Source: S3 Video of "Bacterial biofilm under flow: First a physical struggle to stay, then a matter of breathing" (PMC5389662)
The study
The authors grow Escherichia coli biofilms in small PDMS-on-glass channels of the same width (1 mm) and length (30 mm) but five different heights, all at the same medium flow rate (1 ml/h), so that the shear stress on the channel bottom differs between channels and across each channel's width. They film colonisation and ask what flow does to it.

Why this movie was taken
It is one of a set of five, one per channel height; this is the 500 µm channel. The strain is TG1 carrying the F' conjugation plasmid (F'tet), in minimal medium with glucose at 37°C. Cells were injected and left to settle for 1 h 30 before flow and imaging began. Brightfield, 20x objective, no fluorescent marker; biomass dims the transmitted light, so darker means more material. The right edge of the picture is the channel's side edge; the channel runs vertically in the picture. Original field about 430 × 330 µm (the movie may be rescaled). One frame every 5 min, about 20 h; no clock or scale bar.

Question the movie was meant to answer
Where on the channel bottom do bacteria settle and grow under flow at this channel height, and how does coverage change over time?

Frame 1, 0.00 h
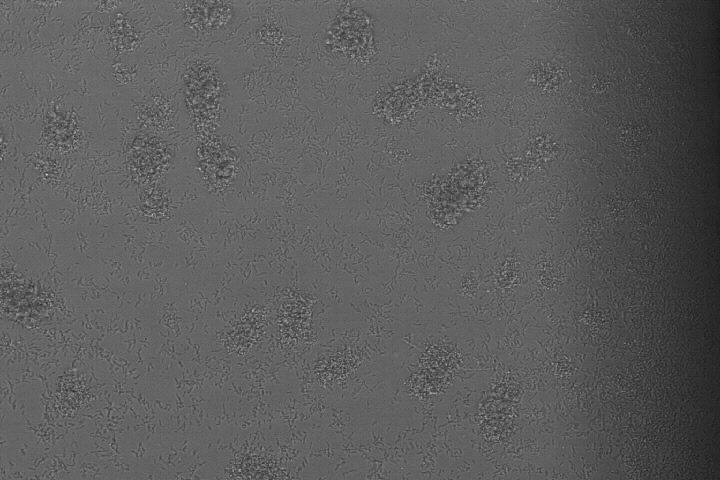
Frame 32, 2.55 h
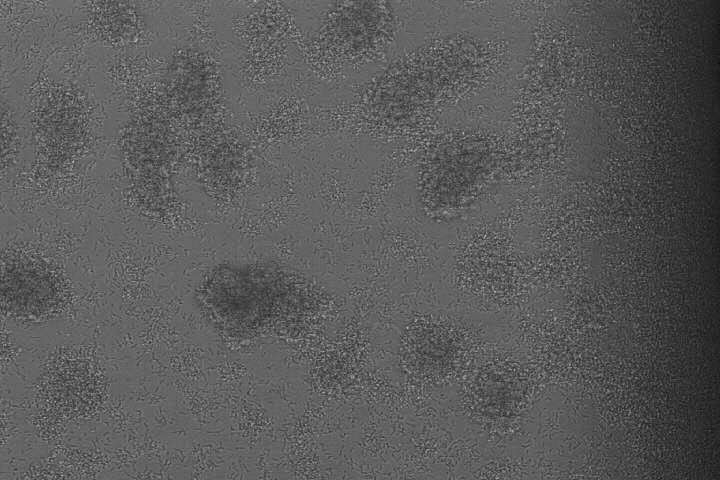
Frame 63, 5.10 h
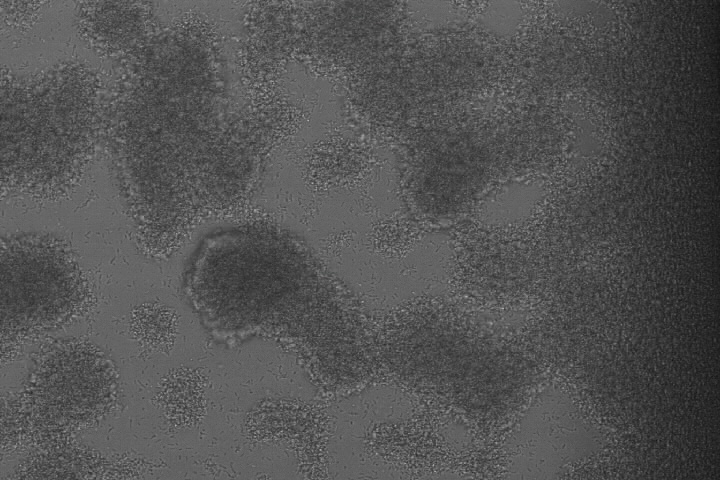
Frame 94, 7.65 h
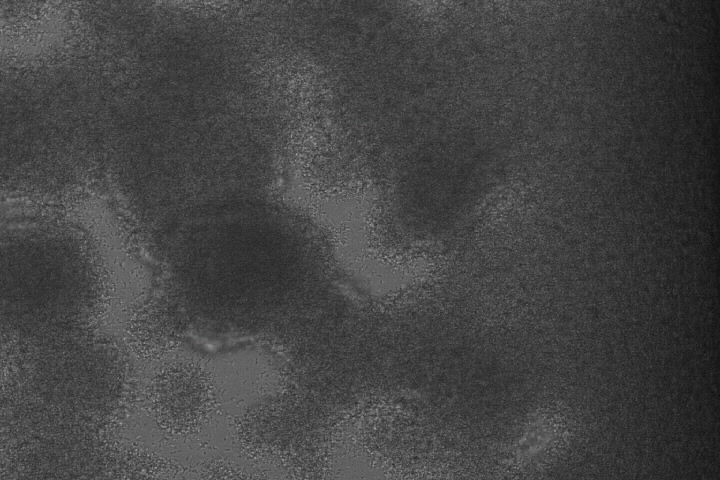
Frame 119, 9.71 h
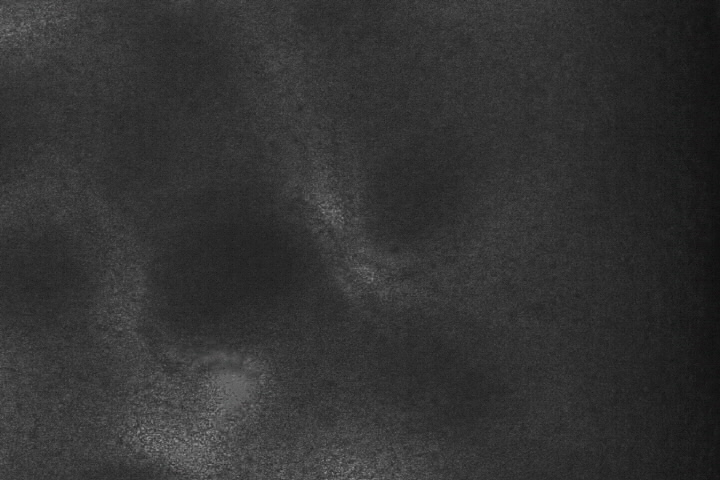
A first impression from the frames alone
A diffuse carpet of restless rods condenses into compact, round microcolonies separated by cleared floor. Seen: at about 2.2-2.8 h, rods lie loosely over most of the exposed floor. By 3.4-5.7 h, the same floor holds compact, roundish microcolonies with nearly smooth bare floor and few rods between them. Rods also change place between five-minute frames, and bare area widens for a while. Division alone can only add cells, so clearing combined with compaction needs gathering, selective loss, or both. Known: F pili extend, retract and can pull cells together; retractile type IV pili drive similar aggregation in other bacteria. Inference: an attractive force between cells, perhaps F pili, may cause a dewetting-like separation into dense and empty phases even under flow. The alternative is that lone rods wash away while only cohesive groups keep their daughters.

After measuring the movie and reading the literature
Loose bacteria thin out as patches round up
In three of five channels, the ones with slower flow, scattered E. coli on the floor thinned by about a third to a half over roughly one and a half to three hours while most trackable patches became rounder and thickened faster than they spread.

What could not be tested comes first. No movie here shows rods being captured or washed off, because frames are 5 min apart, and none lacks the F plasmid. The cause is therefore open.

What is seen holds up. In the 500 um channel, single E. coli rods lie between clumps that exist from the first frame. Rod density hardly changes for three hours, then falls from about 9 to 5.4 per 1000 pixels between 3.1 and 4.7 h. Bare floor grows from 1.9% to 4.9% although clumps are expanding. It had been barer still at the start, so the floor fills and then partly reopens. Rod contrast and frame position are stable.

Two of the four other movies repeat this: texture-empty floor rises from 6% to 18% in the 1 mm channel and from 14% to 26% at 750 um. The 350 and 250 um channels, where few cells settle, do not. After five minutes, rods are found in the same place little more often than chance predicts in the three slower channels; in the 350 um channel 28-41% more are.

Meanwhile ragged patches draw together, merge and round. Solidity rose in 12 of 12 trackable patches at one threshold and 16 of 17 at the next, but only 11 of 16 at the strictest, where two significantly became less compact. Most patches also spread. At the first threshold all 12 gained absorbance faster than area, which ordinary vertical growth would also give.

The rounding and merging suggest that cells cohere more strongly than they stick to glass, as in a fluid drop (inference, about 0.6). Active gathering of floor rods is less secure (about 0.4). Clumps gain mass no faster than the paper's maximum growth rate of about 0.6/h, and rods thin evenly with no halo. In the 350 um channel rods thinned from 2.9 to 1.2 per 1000 px without gathering, so washing away alone can clear a floor. Rods later return in the two tallest channels. F pilus retraction is possible but untested; chemotactic swimming also remains open.

In what I read and viewed, the paper reports growth modes, lag, growth rate, shear threshold and oxygen, not this redistribution. Pilus-built Neisseria colonies that merge and round are known, as are structured F-plasmid E. coli biofilms. What remains new is the early sequence and its timing in three channels. Seconds-scale tracking with pilus, retraction and motility mutants would decide the mechanism.

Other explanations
(a) Selective loss: lone rods detach or are not replaced and only cohesive groups keep daughters. FOR: even thinning at all distances from clumps; division suffices for clump mass; in the 350 um channel rods fell from 2.9 to 1.2 per 1000 px by frame 8 with no clumps gathering them, so loss alone can clear floor. AGAINST: it does not by itself merge or round patches, though loss of ragged edges with vertical growth could. About 0.4 as the main cause of clearing; it can act together with cohesion.
(b) Swimming with chemotactic self-attraction, known in E. coli (PMC5056481). FOR: rods change place. AGAINST: flow should disturb gradients. Untested; about 0.15.
(c) A switch in surface adhesion, e.g. through oxygen. FOR: each field thins broadly and rods return later in the 1 mm and 750 um channels (to 8.4 and 8.9 per 1000 px). AGAINST: minima at about 2.2, 3.4 and 4.7 h (750 um, 1 mm, 500 um) and mean absorbance 0.041, 0.054, 0.10, so no single biomass trigger. No oxygen was measured at these times (Fig 8). About 0.3 as a contributor to timing.
(d) Focus, drift or threshold artefact for the clearing: under 0.05. Regression from ragged starting shapes inflating the rounding counts: possible, and no unattractive strain is available as a control.

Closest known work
Nearest opened: PMC6224386 (passages). Neisseria gonorrhoeae microcolonies built by retractile type IV pili merge and relax to spheres. Same: merging and rounding of fluid aggregates. Different: cocci, another pilus, merger watched directly.
PMC2270907 (opened, passages): E. coli K-12 with transfer-constitutive IncF plasmids forms structured flow-chamber biofilms with microcolonies; plasmid-free cells are scattered and loosely attached at 24 h. Same: F-plasmid E. coli microcolonies under flow. Different: mature biofilms; early redistribution not in the passages read.
PMC5056481 (opened, passages): E. coli autoaggregation needs motility and is enhanced by AI-2 chemotaxis; reversible. Different: mainly liquid or static, Ag43 or curli.
Titles or abstracts only: PMC4625442, PMC8132470, PMC11813099, PMC5371073, PMC6581867.
LEFT AS NEW: an early sequence in F' E. coli under flow in which the exchanging floor population thins while patches merge and round, with timings in three channels.

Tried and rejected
Focus and drift (rejected). Depletion halo as evidence of capture (looked for, not found). Cell budget as evidence of capture: one patch rose from 17.5 to 55.3 integrated absorbance at frames 44-56, faster than growth, but fragments joined its mask, and larger regions show no excess. First tracking followed only 2 of 5 seeds (one seed lost, two joined neighbours), so all trackable patches were then tracked at three thresholds. 'Without spreading' was withdrawn: most patches spread. Common biomass trigger (not supported). Rod tracking is impossible at 5 min.

